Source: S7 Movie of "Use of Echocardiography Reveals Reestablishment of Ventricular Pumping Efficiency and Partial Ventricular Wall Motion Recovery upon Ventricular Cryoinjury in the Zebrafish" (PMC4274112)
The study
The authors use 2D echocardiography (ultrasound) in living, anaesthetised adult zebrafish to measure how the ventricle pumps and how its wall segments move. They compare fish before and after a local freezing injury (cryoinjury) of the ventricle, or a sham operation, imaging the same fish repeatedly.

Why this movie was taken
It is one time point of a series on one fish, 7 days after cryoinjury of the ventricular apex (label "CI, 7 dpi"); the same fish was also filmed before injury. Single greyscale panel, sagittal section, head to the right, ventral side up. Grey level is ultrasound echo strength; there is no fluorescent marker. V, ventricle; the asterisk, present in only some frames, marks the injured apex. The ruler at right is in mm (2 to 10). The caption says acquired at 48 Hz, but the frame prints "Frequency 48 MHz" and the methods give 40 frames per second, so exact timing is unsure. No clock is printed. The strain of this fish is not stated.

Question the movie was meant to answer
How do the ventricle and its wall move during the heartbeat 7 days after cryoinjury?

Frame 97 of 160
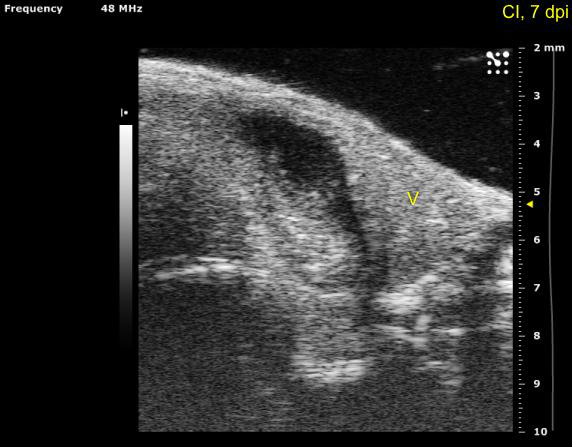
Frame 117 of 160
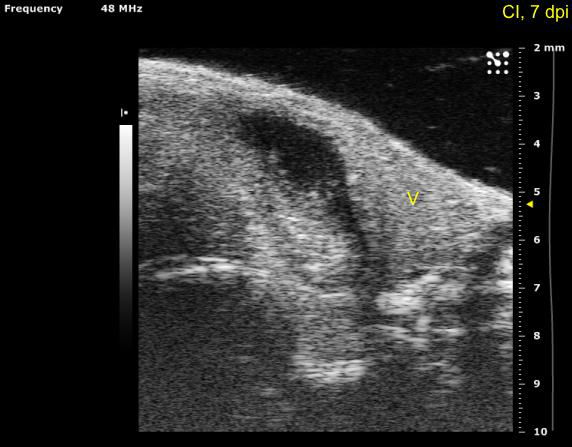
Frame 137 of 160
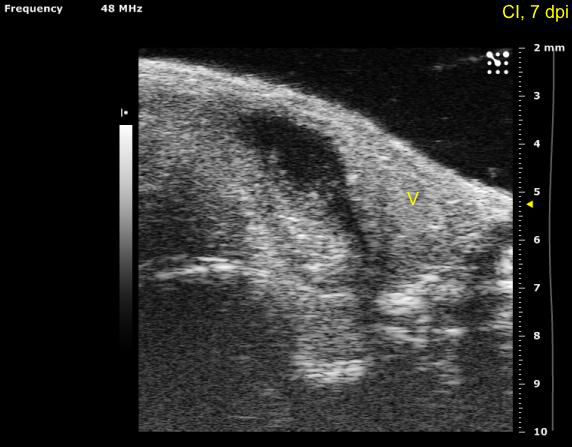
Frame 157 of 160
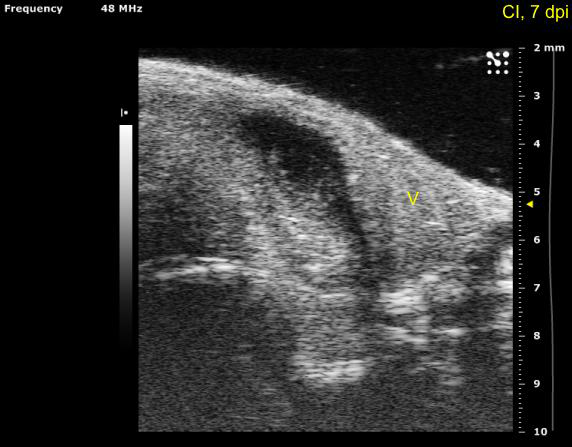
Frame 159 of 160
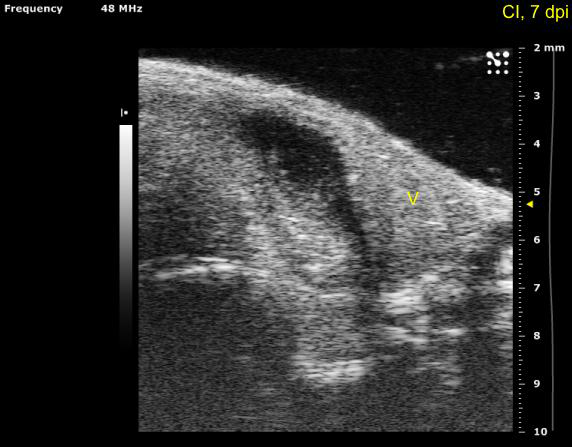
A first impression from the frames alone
The injured apex moves opposite to the surviving wall, inward in probable filling and outward in probable ejection. Seen in this movie (notes): the apex moves about 0.04-0.05 mm inward while the base moves away and the side edges widen, then about 0.04 mm outward while the base descends. The body was still in this cycle. Known: muscle that cannot shorten can bulge when the rest contracts. Inference: dyskinesia at 7 dpi would be more than simple loss of motion and would waste part of the stroke. The body wall moves with the apex, so whole-heart sliding, or an adhesion of the wound to the chest wall after surgery, would look alike.

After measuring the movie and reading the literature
Frozen heart tip moves the wrong way
In one zebrafish, seven days after the tip of its heart was frozen, the tip moved inward by about 0.03-0.05 mm when the chamber was probably filling and outward by about 0.04-0.05 mm when it was probably squeezing; the source paper already names and scores this kind of wrong-way motion, and the same fish before injury showed a weaker outward drift too.

A ventricle with a dead patch can fail in two ways: the patch may not move (akinesia), or it may be pushed outward while the rest contracts (dyskinesia). The first reader proposed the second for this one fish at 7 days.

First, what speaks against a firm answer. The phase of the heartbeat has no independent marker. One clean cycle exists, cut off by the end of the file. The same fish before injury also shows its apex drifting outward, by 10-19 um, in the phase that should be ejection. None of five other movies shows the full pattern; in a second 7-day fish the authors' contour has an almost fixed apex while area falls 11%, which looks akinetic.

What is seen holds up. Patches at the apex move inward by 24-31 um in frames 97-118 (47-52 um from 94 to 120) and outward by 40-51 um in frames 124-158. Along the long axis this remains after subtracting the liver (44-50 um) or the base (35-41 um), and a known shift added to the frames is recovered. Sliding of heart or body is therefore not the cause. Two details fail: the base hardly moves, and only the posterior side widens. The body wall over the apex moves with it, so an adhesion cannot be excluded.

What phase is this? Blood speckle breaks up in a short and a long burst, repeating about every 105 frames. A sham fish shows the same bursts; its posterior wall moves out in 3 of 3 short bursts and in during 2 of 2 long ones, which marks filling and ejection. Its apex, relative to liver, moves outward in filling and inward in ejection, the reverse of the injured fish; relative to its base it hardly moves. So the sham supports the phase assignment more than it supports a large normal apical stroke.

The best outside support is the paper's own material. Its dyskinesia example, S12, matches S8 frame for frame. S8 is this same fish at 30 days, so the authors themselves scored its apical segments as paradoxical. The paper defines dyskinesia and plots a raised wall motion score from 7 days on, but gives no displacement and no score for this fish at 7 days. A later speckle-tracking study reports akinesia and wall delay.

Conclusion: a passive apex bulging in ejection is the leading reading (about 0.5), with shape change, out-of-plane motion or a pattern already present before injury as main rival (about 0.3). The cause is untested. The phenomenon is one that the source paper already reports; what is left is a size and a probable earlier date in one animal.

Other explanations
1. Apex that does not contract, moved by shape change, rotation or motion out of the image plane, or by a pattern normal for this fish and view. For: pre-injury apex drifts outward 10-19 um (18-28 um relative to base) in its long bursts; amplitude is 1-2.5 px; sides narrow little in ejection; S2 is akinetic-like. Against: size is about two to three times the pre-injury drift, and there is a matching inward phase that S6 lacks. About 0.3.
2. Adhesion or tethering to the body wall. For: wall and apex move together; the paper says adhesions often form, though it names the dorsal wall. Against: wall appears to move less than the apex; heart and wall lie together before injury as well. Alone about 0.08; may coexist.
3. Phase misassigned, apex contracting normally in 94-120. For: no independent timing. Against: posterior wall moves outward at that moment; sham calibration (1 fish). About 0.1.
4. Whole-heart or body sliding, or tracking noise. Against: liver and base still, positive control recovered, agreement across lags. About 0.02.

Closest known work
PMC4274112 (source, opened): defines, scores and illustrates dyskinesia after cryoinjury, using this fish at 30 dpi. Left as new: only a size and a probable earlier date (7 dpi) in one animal.
PMC4390243 (opened, passages): speckle tracking of cryoinjured adult zebrafish; akinesia of injured segments and increased opposing-wall delay until 60 dpi. Same method and injury; differs in reporting no paradoxical outward motion in the passages read.
PMC3078894 and PMC6617397: search listing only, not opened.
Systolic bulging of non-contracting muscle in mammalian infarcts is established knowledge.

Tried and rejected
Whole-frame lag correlation and PCA to find the beat: dominated by drift and body shift. Dense arrow field: unreliable at the skin-water edge and in blood. Broad sector averages mixed skin, apex and blood and gave only 18 um in, 32 um out; replaced by fixed patches. Pre-injury anterior wall could not be tracked (CI up to about 0.16 mm wide). S8 apex patches are also noisy (CI up to 0.07 mm wide). S1, S3, S4, S9, S10, S11 not opened (limit of five).

